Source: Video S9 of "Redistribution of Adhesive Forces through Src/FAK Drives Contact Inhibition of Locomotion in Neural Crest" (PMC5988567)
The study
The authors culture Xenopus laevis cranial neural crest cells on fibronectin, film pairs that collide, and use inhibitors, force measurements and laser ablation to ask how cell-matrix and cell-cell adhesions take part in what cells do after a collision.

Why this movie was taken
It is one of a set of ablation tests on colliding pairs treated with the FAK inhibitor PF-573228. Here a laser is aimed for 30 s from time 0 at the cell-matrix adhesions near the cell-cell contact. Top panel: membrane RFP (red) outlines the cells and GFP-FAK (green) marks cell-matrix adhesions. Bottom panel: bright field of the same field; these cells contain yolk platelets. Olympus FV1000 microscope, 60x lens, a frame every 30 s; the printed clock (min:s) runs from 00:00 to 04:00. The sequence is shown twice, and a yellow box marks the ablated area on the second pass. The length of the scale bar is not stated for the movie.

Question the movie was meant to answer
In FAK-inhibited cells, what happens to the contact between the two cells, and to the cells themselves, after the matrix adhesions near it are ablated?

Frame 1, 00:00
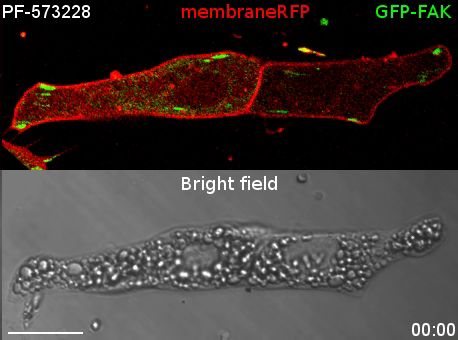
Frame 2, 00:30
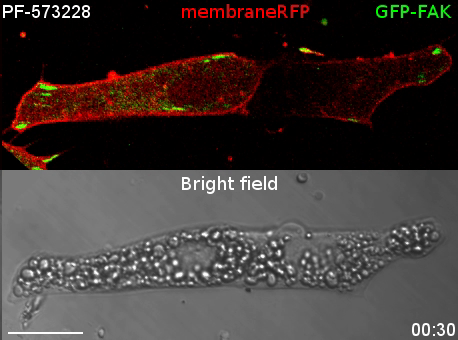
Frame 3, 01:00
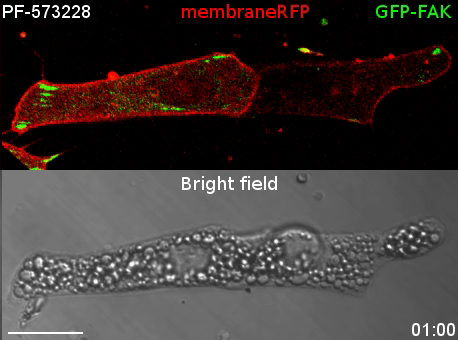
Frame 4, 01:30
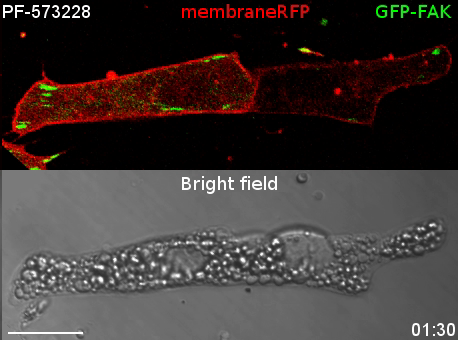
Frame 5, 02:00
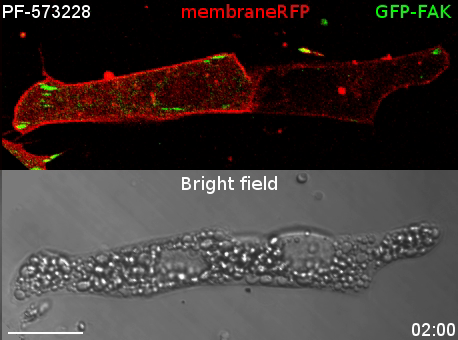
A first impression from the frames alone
The partner's mid-body plaque lengthens after ablation before it is lost. Seen: the plaque is short at 00:00, longer at 00:30, and about one and a half times its first length or more at 01:00-01:30, mostly by extension at the end away from the contact. It then thins from 02:00-02:30 and is nearly gone by 03:00-03:30. The notes record only the loss. Known: focal adhesions often elongate under raised tension and can disassemble when unloaded. Inference: load shed by the ablated adhesions may have passed through the contact to this plaque, strengthening it for about a minute until it failed or was unloaded. That would be a force readout in a movie with no force measurement. A focus change or merging with a nearby spot could also lengthen it.

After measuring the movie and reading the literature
Two neighbouring adhesion spots read as one lengthening
In the cell next to the lasered one, an adhesion that seems to lengthen for about a minute is better described as two neighbouring spots, both there from the first frame, that join in outline before both are lost; whether their total signal grows depends on how it is normalised.

First, what is missing. This is one plaque in one cell of one pair, with one frame before any laser effect and no sham, un-ablated GFP-FAK pair or force measurement. Why the plaque changes is therefore untested.

The impression can be reproduced. In the un-ablated cell, one outlined object grows from about 16 to 24 px between 00:00 and 00:30-01:30, and it does so also when measured at 35% of its own peak, 14 to about 22 px. At 50% it is clearly longer at 00:30 only.

But two collinear spots are present from the first frame, a bright one and a fainter one on the side away from the contact. A two-spot profile describes the signal better than one peak or one long bar in 7 of 7 frames. The bright spot alone is wider in one frame only and loses signal; the faint one brightens 1.5-2.4 fold depending on background; and the gap between them fills until 02:00. "One plaque that lengthens" is thus the wrong description.

Evidence against my reading is the summed signal. It is flat to 01:30 with my main background and relative to one leading-edge plaque, but rises 1.25-1.5 fold relative to the top plaque, another leading-edge plaque, static debris and the whole cell, all of which fade. Some real gain of FAK cannot be excluded.

Load transfer is still not supported. The opposite mid-body plaque of the same cell, nearer the contact, dims to 0.70. Two small leading-edge plaques and bright-field sharpness peak at 01:00, pointing to some change of focus or cell height, though other plaques fade then. In Video S4, without ablation, segmented plaques change length by similar fractions between 30 s frames. In Video S1, the one other opened ablation movie with GFP-FAK, the partner shows no lengthening (0 of 1), though it is a weak control.

The paper does not follow such plaques: Fig 7I crops green to the contact, and Figs 7J, 1Q and S1D plot contact or protrusion length. Fig S3B gives an adhesion longevity under six minutes near contacts in the inhibitor, so loss within four minutes is ordinary. Published work opened here shows elongation rate to be insensitive to tension, and sliding before disassembly after a local rise of force; the shift of 2-3 px here is equally explained by one-sided loss.

I conclude that two spots joined in outline and were then lost. Ordinary turnover, perhaps with a small focus change, is the likeliest cause, and it remains inferred.

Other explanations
1. Load passed through the contact (first reader), about 7%. For: timing; gap filling; the reference-corrected rise of A+B (4 of 5 references). Against: uncorrected sum flat or falling with two backgrounds; A alone not durably longer; the opposite mid-body plaque of the same cell, nearer the contact, dims to 0.70 by 01:30. Untested: force, sham, baseline.

2. Sliding of the adhesion away from the contact before loss, about 20%, compatible with the best reading. For: A shifts about 3 px and B about 2 px (about 0.9 and 0.6 um if the bar is 20 um as in Fig 7). Against: loss from A's contact-facing end gives the same shift; A's centre returns to 176.8-177.5 by 02:00-02:30.

3. Focus change as sole cause, about 15%. For: LE2, LE3 and bright-field sharpness. Against: plaques do not change together.

4. Spontaneous turnover, the likeliest biology. For: in S4 without ablation, segmented plaques go 19.4, 25.8, 16.5 px and 23.6, 27.6, 28.0, 17.9 px in successive 30 s frames; longevity near the contact in PF-573228 is about 5.6 min (Fig S3B). Against: S4 is untreated, a different microscope, and its automatic segmentation may itself merge spots.

5. Bleaching: could explain A's dimming, not B's rise. If debris loss (to 0.7) is bleaching, A+B gained signal.

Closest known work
Nearest: PMC5988567 (source, passages and figures opened): same movie, adhesion turnover and longevity, contact length after ablation; no partner-plaque measurement.
PMC11217342 (passages opened): optogenetic KANK1 activation raises local traction, then adhesions slide centripetally and disassemble. Same: small displacement before loss. Differs: force measured, no adhesion ablation, no partner cell.
PMC3726642 (passages opened): elongation rate (peak near 0.15 um/min) is insensitive to a large fall in tension, while lifetime falls. Differs: U2OS cells; it shows that length is a poor force readout.
PMC5795008: abstract only, not opened.
Left as new: nothing established; only an untested single-plaque observation.

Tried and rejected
Drift as cause: at most 0.6 px. Encoding noise: both passes agree within about 1%, but are the same data. Saturation: at most 26 pixels per frame. Uniform focus change: rejected as sole cause. My first statement that total signal does not rise was too strong: it holds without reference correction and for LE1, not for four other references. S2, S7, S8: membrane label only. S1: partner FAK signal 21.1 to 14.2, no lengthening; weak control.

